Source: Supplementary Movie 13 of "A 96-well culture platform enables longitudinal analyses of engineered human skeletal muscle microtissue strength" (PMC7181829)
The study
The authors grow 3D human muscle microtissues (hMMTs) from primary human myogenic progenitors in a hydrogel. Each is anchored between two flexible silicone (PDMS) micro-posts in a well; post displacement during stimulation is used to calculate force.

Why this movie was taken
It is part of a test of chemotherapy drugs on already formed myotubes. It consists of two bright-field clips, vehicle control and gemcitabine, introduced by a title card ("Tetanus (20 Hz)"). Drug or vehicle was given once on differentiation Day 7; filming is on Day 14 during 20 Hz electrical stimulation. The caption gives 320 nM and DMSO vehicle, but the article gives 320 µM (a supraphysiological dose) and PBS. The view is of a micro-post and hMMT, filmed with an iPhone SE on a microscope. There is no fluorescent reporter; colour marks no molecule. Clip order should be read from any on-screen labels. Magnification, playback speed and scale are not known here.

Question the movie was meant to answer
How does the micro-post move during stimulation in each condition, and does this differ between vehicle and gemcitabine?

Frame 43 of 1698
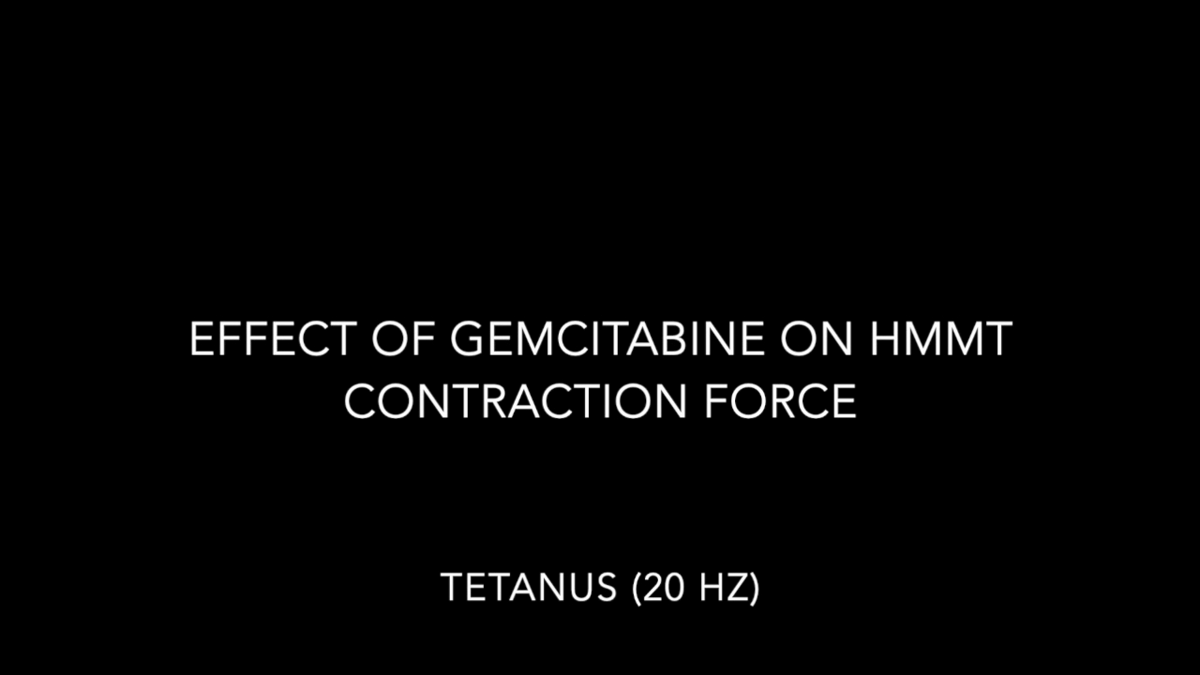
The human muscle microtissue is a bundle of multinucleated myotubes, fused from myogenic progenitors in a hydrogel and strung between two flexible silicone posts that act like tendons. In skeletal muscle generally, an electrical pulse depolarises the myotube membrane, voltage sensors open ryanodine receptors, and calcium leaves the sarcoplasmic reticulum, freeing actin for myosin to pull. At 20 Hz, pulses arrive every 50 ms, usually before calcium has been cleared and the tissue has relaxed, so twitches sum into a tetanus. The tissue should then hold the post bent inward until stimulation stops and the post's elasticity pulls it back.

The experiment asks whether myotubes exposed once to gemcitabine on Day 7 can still do this a week later. Gemcitabine is a deoxycytidine analogue that blocks DNA synthesis, so it mainly kills dividing cells. Myotubes have left the cell cycle, so weakness would probably reflect other damage, such as to mitochondria, sarcomeres or protein turnover, or loss of the remaining mononucleated cells. Post movement alone could not separate these from poor excitation or calcium release.

No tissue is visible yet: the title card only names gemcitabine, contraction force and 20 Hz tetanus, so the muscle's resting state and response remain unknown.

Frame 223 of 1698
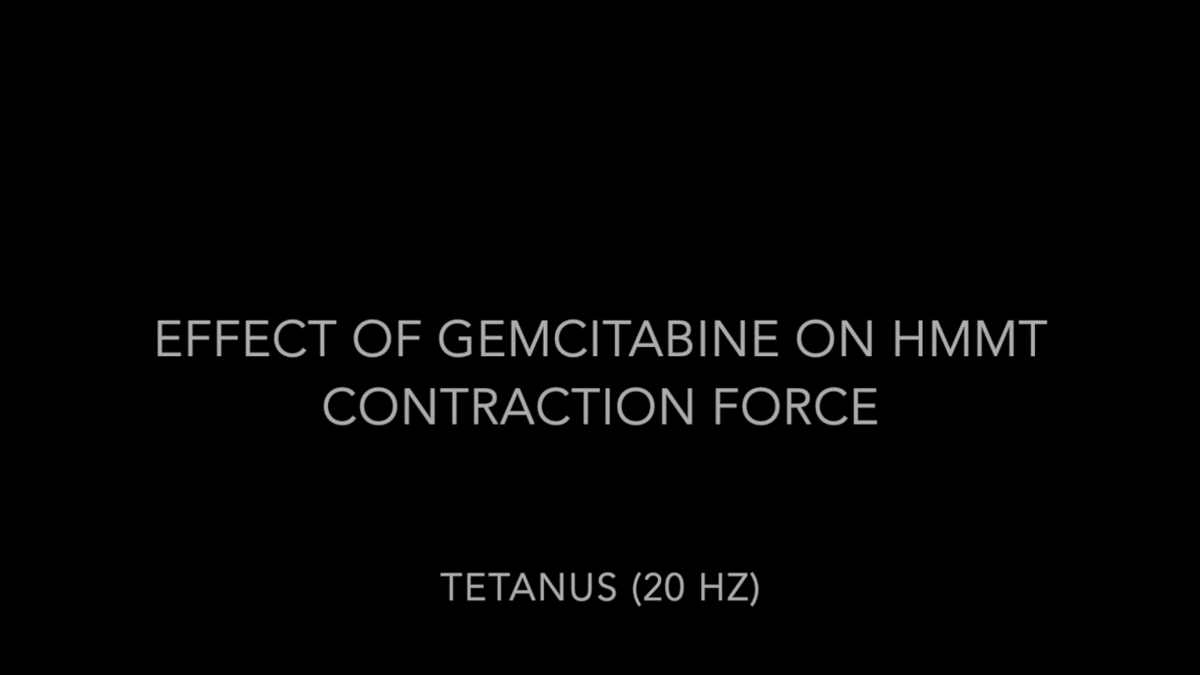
The muscle microtissue has still not appeared: only the title card is shown, and it is now fading, so this interval says nothing about how either the vehicle-treated or the gemcitabine-treated myotubes contract.

When tissue appears, the post's position before stimulation will matter as much as its movement. Even unstimulated, a microtissue of this kind usually pulls its posts inward through passive tension from the remodelled matrix, the myotubes and any remaining mononucleated cells. Tetanic force is the extra bending above that baseline. A gemcitabine-treated tissue could therefore differ in two separate ways: a changed resting pull, which would suggest loss of cells or matrix tension, or a smaller added deflection, which would suggest that the myotubes excite, release calcium or generate crossbridge force less well. Comparing deflections as forces also assumes equal post stiffness and the same tissue height on the post.

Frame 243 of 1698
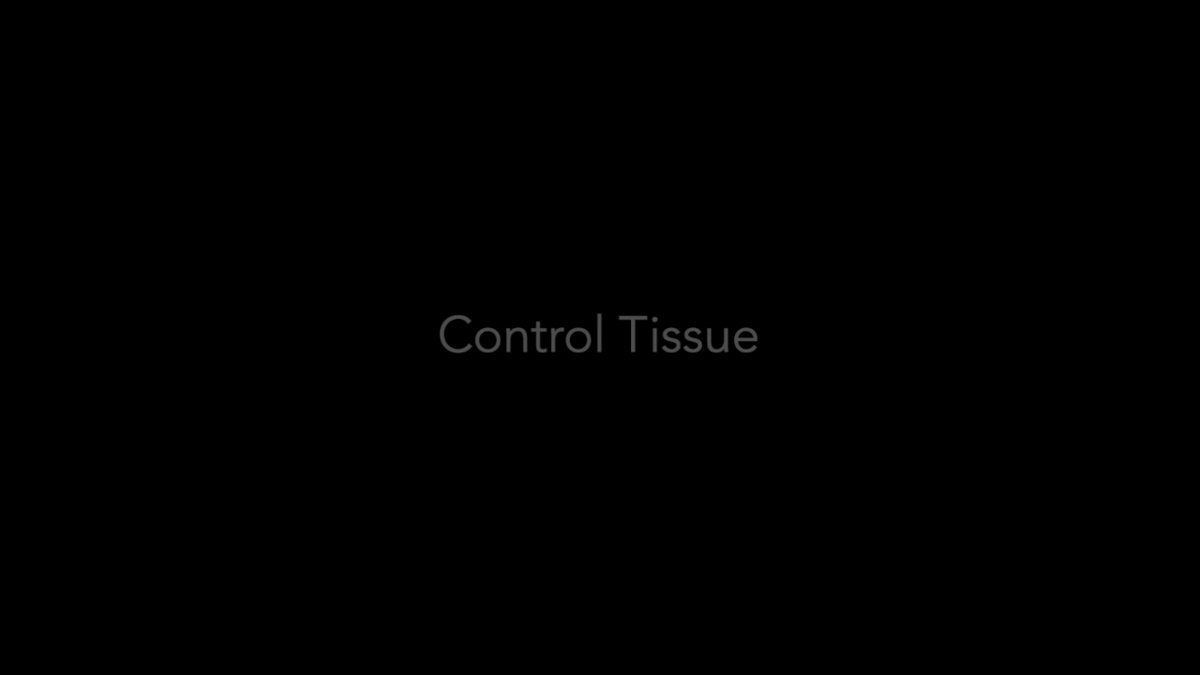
The control microtissue comes first: a "Control Tissue" label is fading in, so the next clip should show vehicle-treated myotubes, though no muscle or post is visible yet and nothing about contraction can be read.

This tissue sets the reference for the drug comparison. It received vehicle on Day 7 and then matured for the same week, so its myotubes should show what undrugged human muscle of this age can do at 20 Hz. In cultured myotubes generally, that week adds sarcomeres and improves the coupling of membrane excitation to calcium release. If the control bends its post and holds it, the stimulation and the post readout both work, and a weaker gemcitabine-treated tissue could then more reasonably be blamed on the muscle. If the control barely moves, a still post in the treated clip would say little about the drug. One tissue per condition also cannot show how much healthy microtissues vary.

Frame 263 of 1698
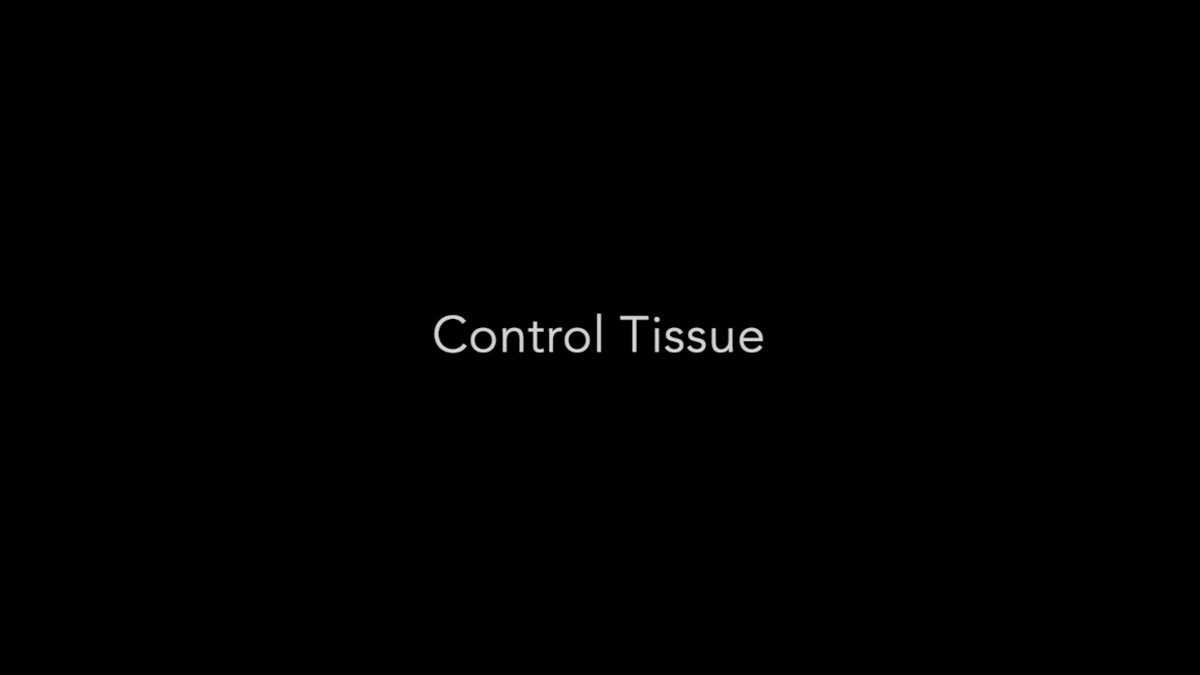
The control microtissue is still out of view: its label has only become fully legible, so the vehicle-treated myotubes have shown neither their resting pull nor a tetanic contraction.

Once they appear, the time course of post bending should say more than its peak alone. In skeletal muscle generally, the rise reflects how quickly calcium saturates troponin and crossbridges stretch the elastic elements in series, here the matrix and the post itself. A steady plateau means that excitation, calcium release and ATP supply keep pace with the pulses, whereas ripple at the pulse rate would mean partial relaxation between them. A sag during stimulation would point to failing excitation or calcium release, or to fatigue. The return depends on calcium pumping back into the sarcoplasmic reticulum and on crossbridge detachment. Because playback speed is unknown, these phases can be compared in shape but not given absolute rates.

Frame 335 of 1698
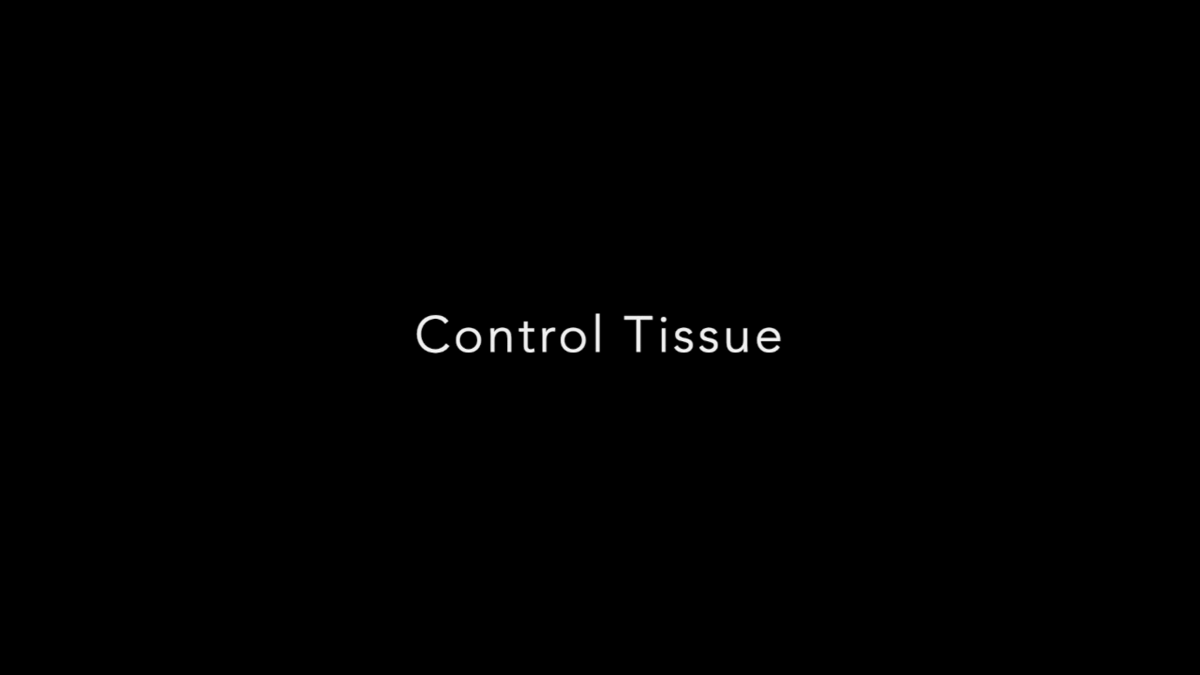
The vehicle-treated myotubes remain unseen: only the "Control Tissue" label is shown, now starting to dim, so this interval gives no evidence about their resting tension or their response to 20 Hz stimulation.

One point will help in reading the coming clip. The tissue was built from myogenic progenitors, with no motor neurons described, so the electrical pulses probably excite the myotube membranes directly rather than through neuromuscular junctions. Any post bending would then test the muscle's own chain from membrane excitation to crossbridge force, and a drug effect on nerve or synapse could not explain a difference between the clips. The post would report the summed pull of all myotubes attached along its axis, so it could not distinguish many weak myotubes from a few strong ones.

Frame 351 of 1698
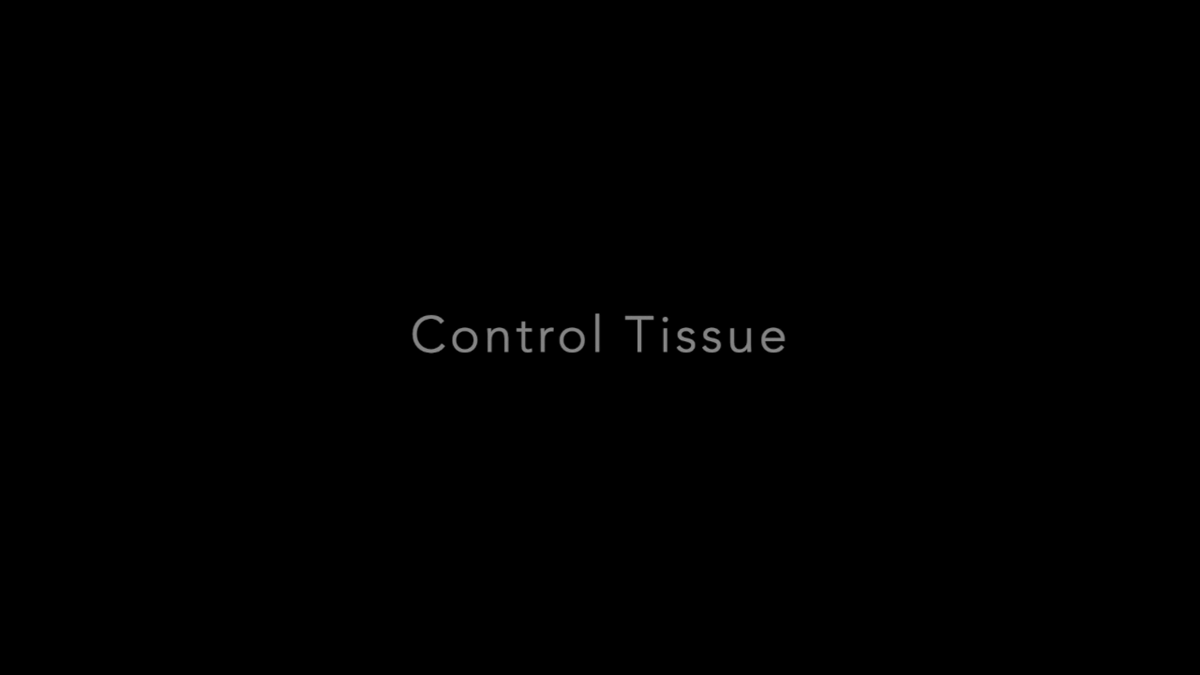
The control microtissue has still not come into view: only its label is fading, so the vehicle-treated myotubes have yet to show a resting pull or a response to 20 Hz stimulation, and the comparison with gemcitabine remains open.

The first thing to establish when the tissue appears is whether it is quiet before the pulses begin. Cultured myotubes can twitch spontaneously, so only post movement that starts and stops with the stimulation, or clearly exceeds any earlier twitching, could be assigned to the evoked tetanus. If the clip carries no stimulus marker, that timing will have to be inferred from the movement itself.

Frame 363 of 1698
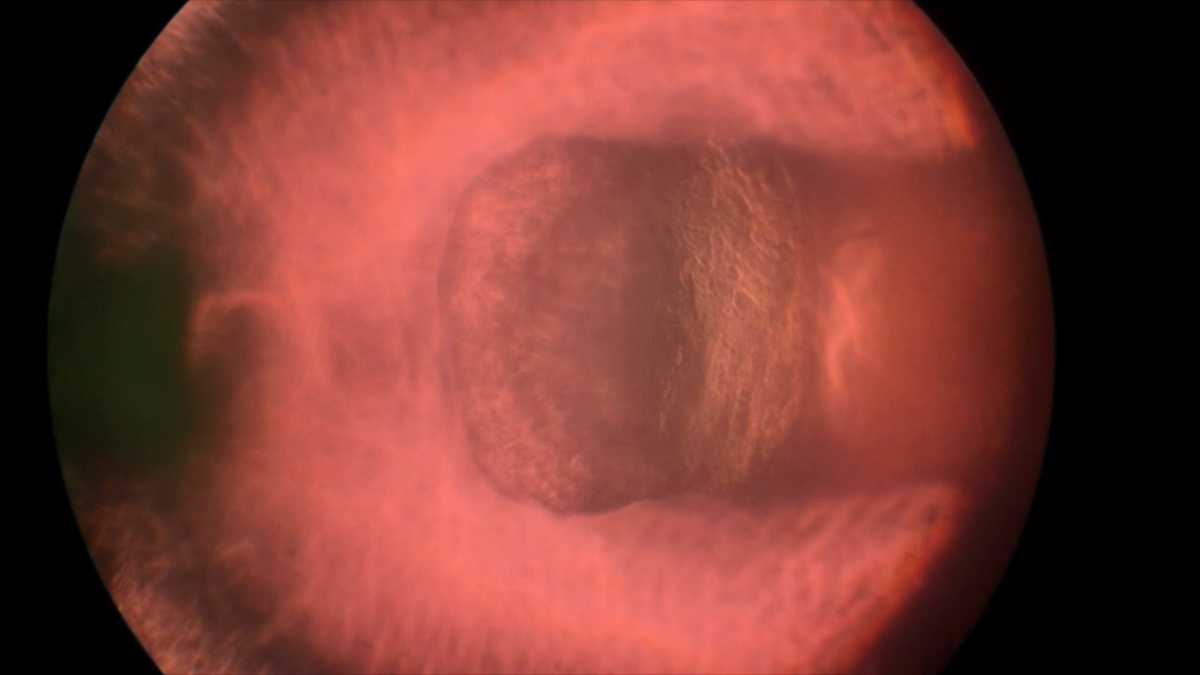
The vehicle-treated microtissue is now in view at one of its anchors and appears quiet: between the first two tissue frames, neither the anchor region nor its rounded outer edge shifts measurably. That is only a moment, so it gives a provisional starting position rather than proof that the myotubes are fully relaxed. A held contraction could look equally still, and nothing on screen marks the stimulus.

The rounded, textured structure is probably the post with tissue around it, and the darker band leaving one side is probably the muscle running toward the other post, out of view. Myotube contraction should therefore pull the anchor along that band. Fine strands cross the anchor roughly perpendicular to it. They could be cells and matrix wrapped around the post, which would carry force into the silicone, or texture in the silicone itself; bright field cannot settle this, nor show sarcomeres here.

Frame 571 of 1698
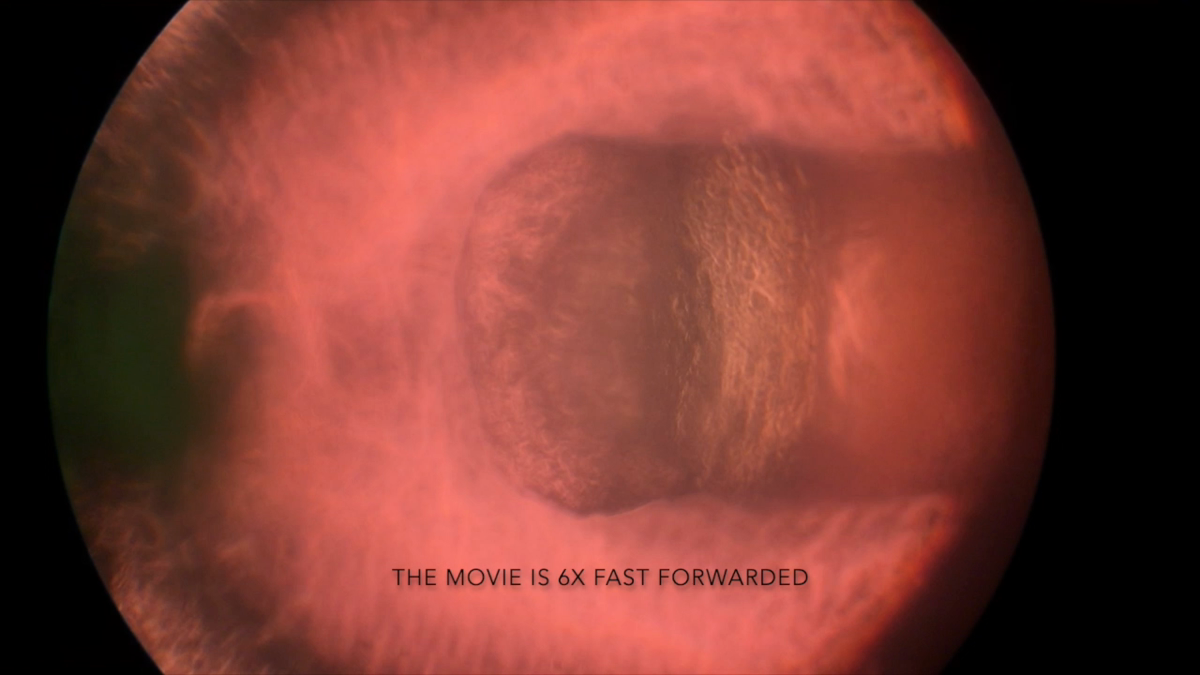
The control myotubes are contracting in sustained bouts and relaxing between them. The anchor is drawn toward the muscle band by about a twentieth of its own length, returns to within one or two percent of its resting position, does this a second time and is now held in a third pull, while the surrounding well stays still. The muscle is therefore bending the post rather than the whole view drifting, and the strands travel with the anchor, so they belong to the post or the tissue wrapped around it.

Each pull rises fast, climbs slowly for about 25 frames without sagging, then lets go abruptly. That shape fits a fused tetanus: calcium stays high and crossbridges keep stretching the elastic elements until the pulses stop, then calcium is pumped back and the post re-extends the muscle. Nothing marks the stimulus, but the muscle lay still for nearly 50 frames before the first bout, which makes spontaneous twitching a less likely cause.

The playback is labelled 6×, so ripple at the pulse rate could not be resolved. The second pull is about 4% smaller than the first, and the third is about a tenth smaller than the first was at the same stage, so force has begun to fall.

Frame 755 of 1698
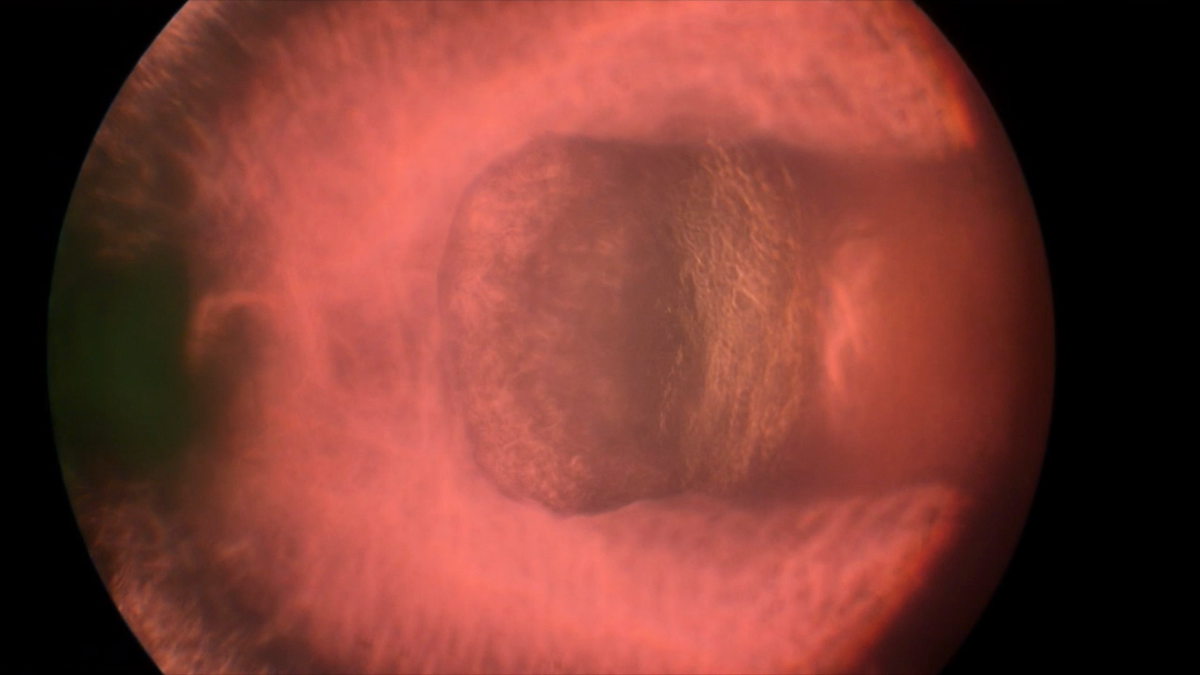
The control myotubes go on contracting and relaxing, but each tetanus is weaker than the last, and the muscle is now back at rest. The third pull is released, then the anchor is drawn toward the muscle band twice more, by about a twenty-fourth and then a twenty-sixth of its length, against about a twentieth in the first bout. All five pulls run almost purely along the muscle axis, as expected if aligned myotubes share one line of force.

The total fall is nearly a quarter. The bouts last about the same time, so a shorter stimulus does not explain it, and the anchor returns to its starting outline each time, so the post has not slackened. Probably the myotubes recover incompletely between trains, through less calcium released per pulse, failing excitation in some fibres, or metabolites such as phosphate weakening crossbridges; post movement cannot say which.

Relaxation does not slow visibly. The anchor loses half its displacement within about 12 frames or less of the peak and about nine-tenths within about 21, with no build-up of residual tension, so calcium reuptake and crossbridge detachment keep pace even as force falls.

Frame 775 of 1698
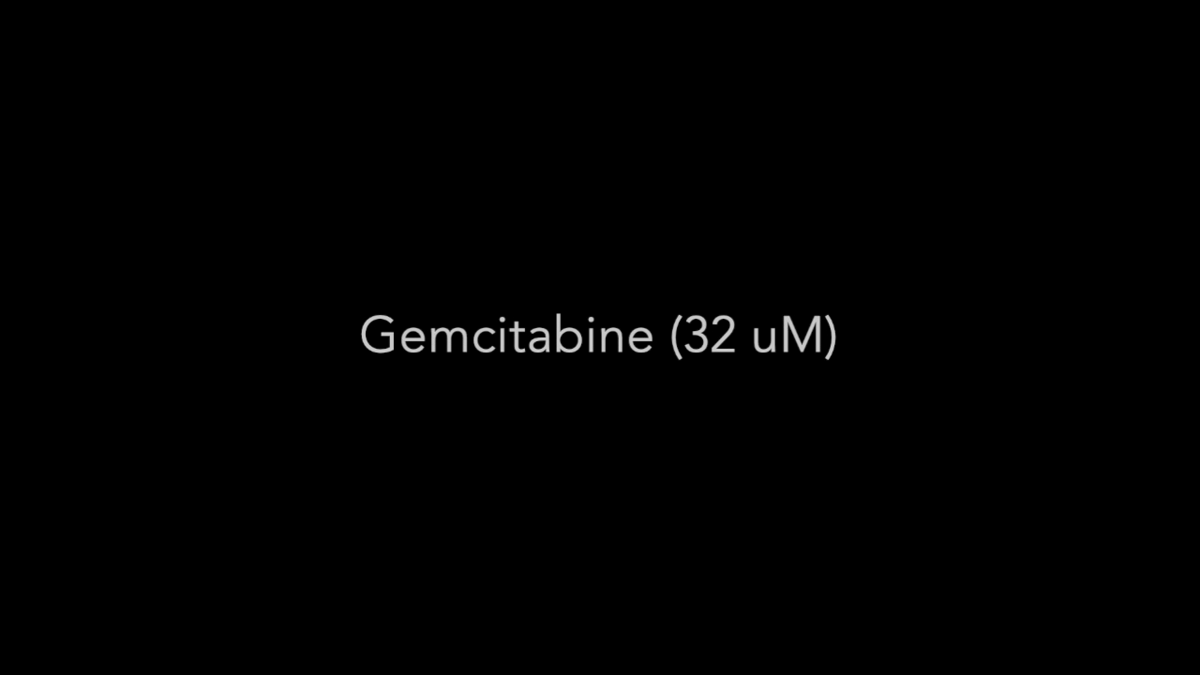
The gemcitabine-treated myotubes come next but are not yet in view: the control clip has ended with its muscle at or near rest, and a label reading "Gemcitabine (32 uM)" is brightening. That dose matches neither the 320 nM in the caption nor the 320 µM in the article, so the exposure behind this clip is uncertain.

The dose matters for mechanism. In other cells, gemcitabine must be phosphorylated before it acts, chiefly by deoxycytidine kinase; mitochondrial thymidine kinase 2 handles it poorly, and the activated drug can inhibit the polymerase that copies mitochondrial DNA [PMC4673171]. Low exposure might mostly remove cells still replicating DNA, while a higher one could probably also disturb mitochondrial DNA or RNA synthesis in the myotubes, which over a week might reduce ATP supply or sarcomere upkeep.

The control's repeated pulls and full returns show that vehicle-treated muscle can visibly bend its post, so weak movement in the treated tissue would be informative, provided stimulation and playback match.

